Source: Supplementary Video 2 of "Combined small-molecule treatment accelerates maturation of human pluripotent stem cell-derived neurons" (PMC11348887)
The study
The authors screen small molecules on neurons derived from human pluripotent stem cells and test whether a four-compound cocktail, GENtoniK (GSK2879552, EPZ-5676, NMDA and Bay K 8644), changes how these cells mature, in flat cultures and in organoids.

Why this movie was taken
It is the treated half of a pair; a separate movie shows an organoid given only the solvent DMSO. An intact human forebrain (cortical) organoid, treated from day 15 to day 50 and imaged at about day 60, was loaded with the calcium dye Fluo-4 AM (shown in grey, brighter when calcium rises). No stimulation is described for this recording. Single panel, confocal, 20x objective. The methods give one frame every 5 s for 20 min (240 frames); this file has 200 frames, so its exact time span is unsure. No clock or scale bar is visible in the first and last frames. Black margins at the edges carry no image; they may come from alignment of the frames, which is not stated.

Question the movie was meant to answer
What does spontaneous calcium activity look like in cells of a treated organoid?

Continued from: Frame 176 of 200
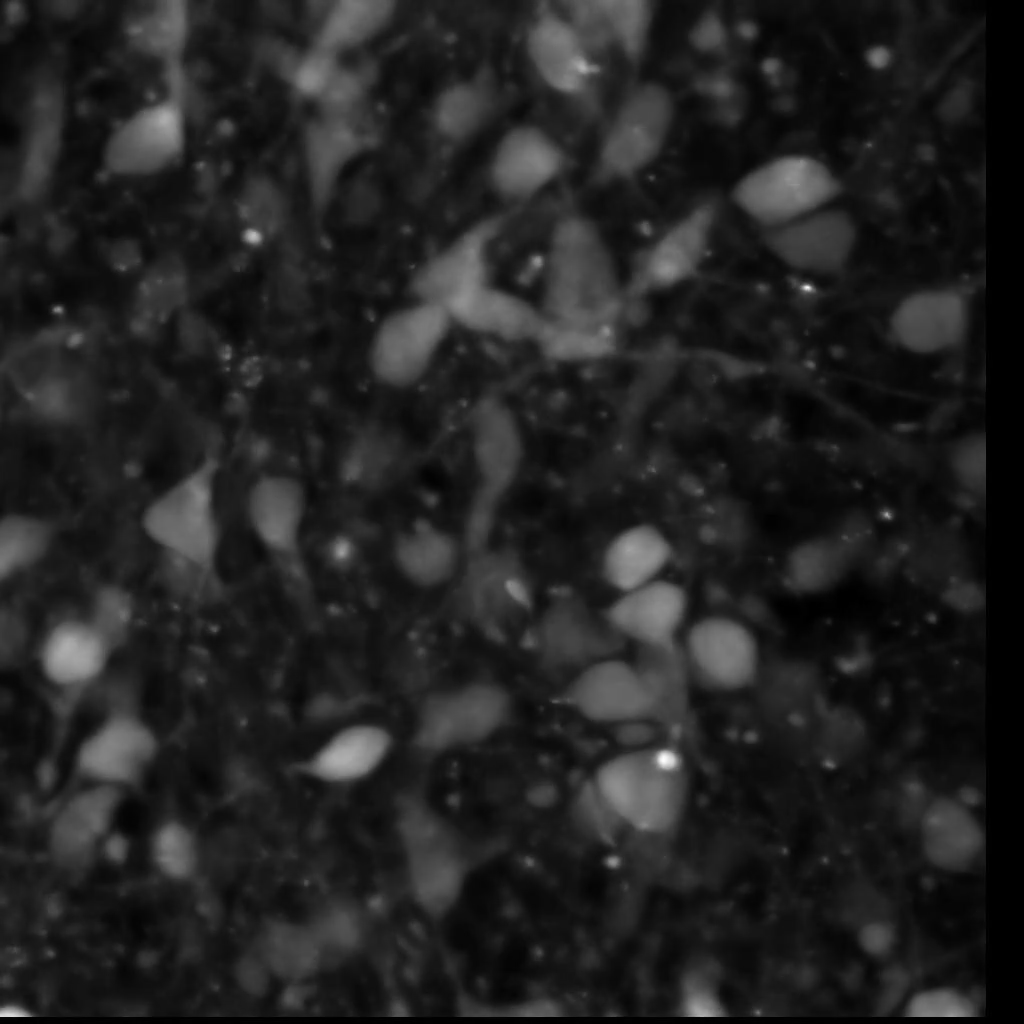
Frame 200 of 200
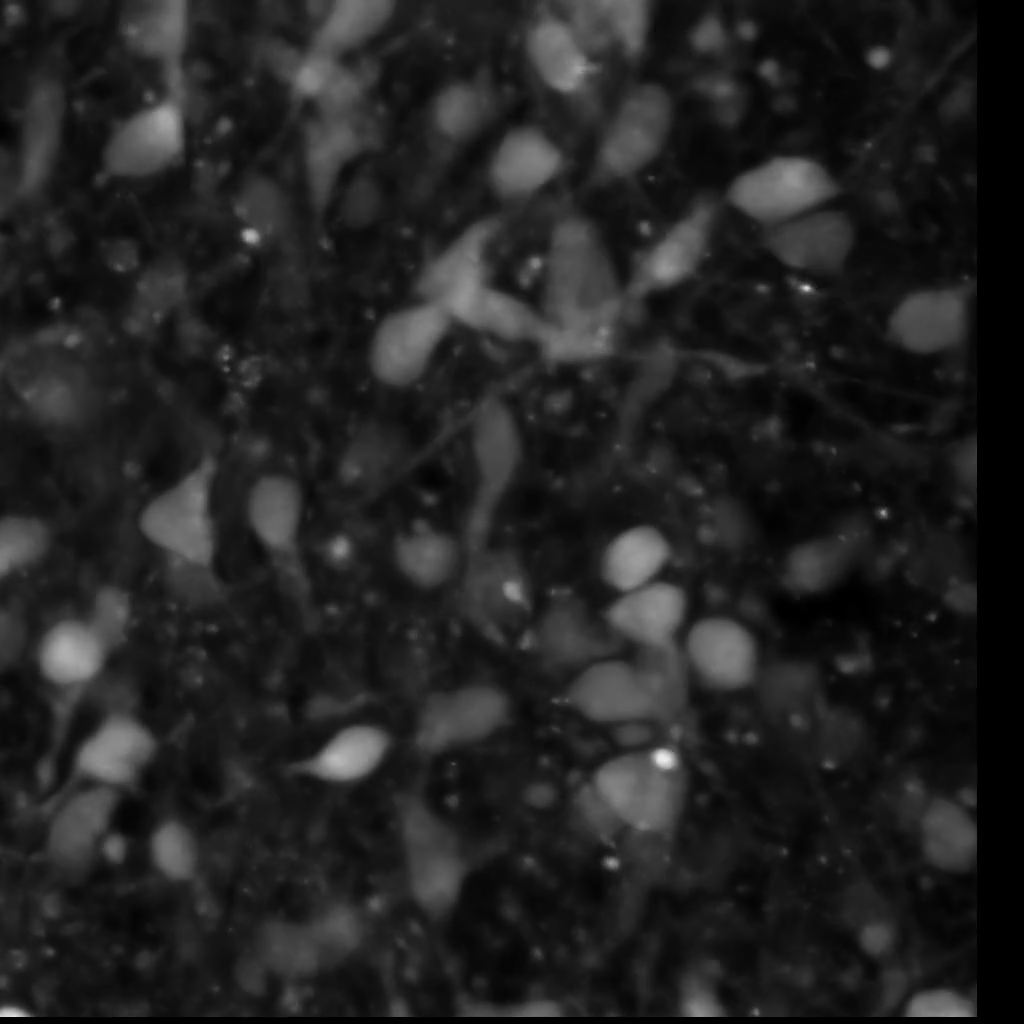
The neurons stay active to the end. The soma below the compact round cell gives brief transients at frames 178 and 187–188, then rises by about a third at 195 and is still elevated in the last frame. The elongated cell below the central cluster brightens by about a fifth at 184, its soma and thick process together, and falls back within about two frames. A bright soma near the edge of the field rises slightly at 181–182. The spindle-shaped cell fires again at 188–190, and its long process beside the elongated cell lights up with it. That process appears all along its length at once because calcium rises inside it, not because it grows.

Across the movie at least eight cells gave clear transients, two of them repeatedly. Most rose within one or two frames and cleared within tens of seconds, so calcium handling in them was intact. At most a few peaked close together and no network-wide burst appeared, which resembles intact cerebral organoids at days 76–104, where activity was individual with little synchrony (PMC6739638). Sparse spike bursts in young neurons are the likeliest explanation, strengthened by the soma and neurite rising together, though cell identity and ER release remain untested. Only a comparison with DMSO across many organoids could link this activity to treatment.

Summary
Neurons keep cytosolic calcium low by extrusion and ER uptake, so Fluo-4 brightens when influx or store release outpaces clearance. In this treated organoid most somata stayed near rest at any moment, but brief transients occurred in every part of the recording (times assume 5 s per frame). The soma below the compact round cell was active throughout: frames 15, 20, 30, 38–40 (3 min), 58, 63, 112 (9 min), 126, 146, 178, 188 and 195 (16 min), with a quieter spell between 65 and 110. The spindle-shaped cell rose at 18, 39, 95–97 (8 min) and 189, and a long thin process rose with it. Others gave one or two clear events: the cell below the first soma (19), the upper (54) and second (162) somata of the central stack, the small oval soma (55), the small soma above the central cluster (87, 155) and the elongated cell (184). Most rises took one or two frames and cleared within tens of seconds. Spike bursts opening voltage-gated calcium channels are the likeliest cause, but neither spikes nor cell identity was measured.

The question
Spontaneous activity in this treated organoid is sparse, irregular and mostly cell by cell: at least eight cells gave clear transients, two of them repeatedly, and others, such as the touching pair, gave weaker or slower ones. Frames 18–20, 38–40, 54–55, 95–98, 155–162 and 184–189 show it best. Steady neighbours make focus or illumination changes unlikely explanations. A few cells sometimes peaked close together, but overall no more often than chance would give, and no network-wide burst appeared. The movie partly answers the question: it shows that activity occurs and how it is distributed in one field, but not whether it is spiking, how typical the field is, or whether GENtoniK raised it. The paper's DMSO recording also contains brief rises in several cells, some of them repeated, so one pair of fields cannot settle that; many organoids are needed.

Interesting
A thin process running several soma lengths past the central cluster brightens each time the spindle-shaped cell fires (frames 18, 39, 95–97, 189, and at 126 with only a slight rise in the soma), so it is probably that cell's own neurite invaded by spikes. At 60–62 its middle stretch lights up without the soma. Whether it is an axon or a dendrite, and whether that local event is synaptic entry, store release or a second process, is unknown. Imaging at tens of frames per second with patch recording and a dye fill would decide.

The soma below the compact round cell and the spindle-shaped cell often peak within a few frames of each other (18–20, 38–40, 95–99, 126, 188–189). The match is better than most random time shifts give, but it is weak and one pair among many, so it is a lead only. Paired recording, with glutamate blockers and TTX, would test for a shared input or connection.

The upper cell of the touching pair widens by about a third while becoming slightly flatter, mostly after frame 101, while the lower one changes less. This could be slow migration or remodelling, but focal drift through an angled cell is at least as likely. Z-stacks with a membrane label would decide. The pair keeps its brightness contrast throughout, although each has weak, separate rises (lower at 87–91 and 113–119, upper at 157–164). Cell type, maturity, resting calcium or dye loading could explain the contrast; a ratiometric dye followed by marker staining would test this.

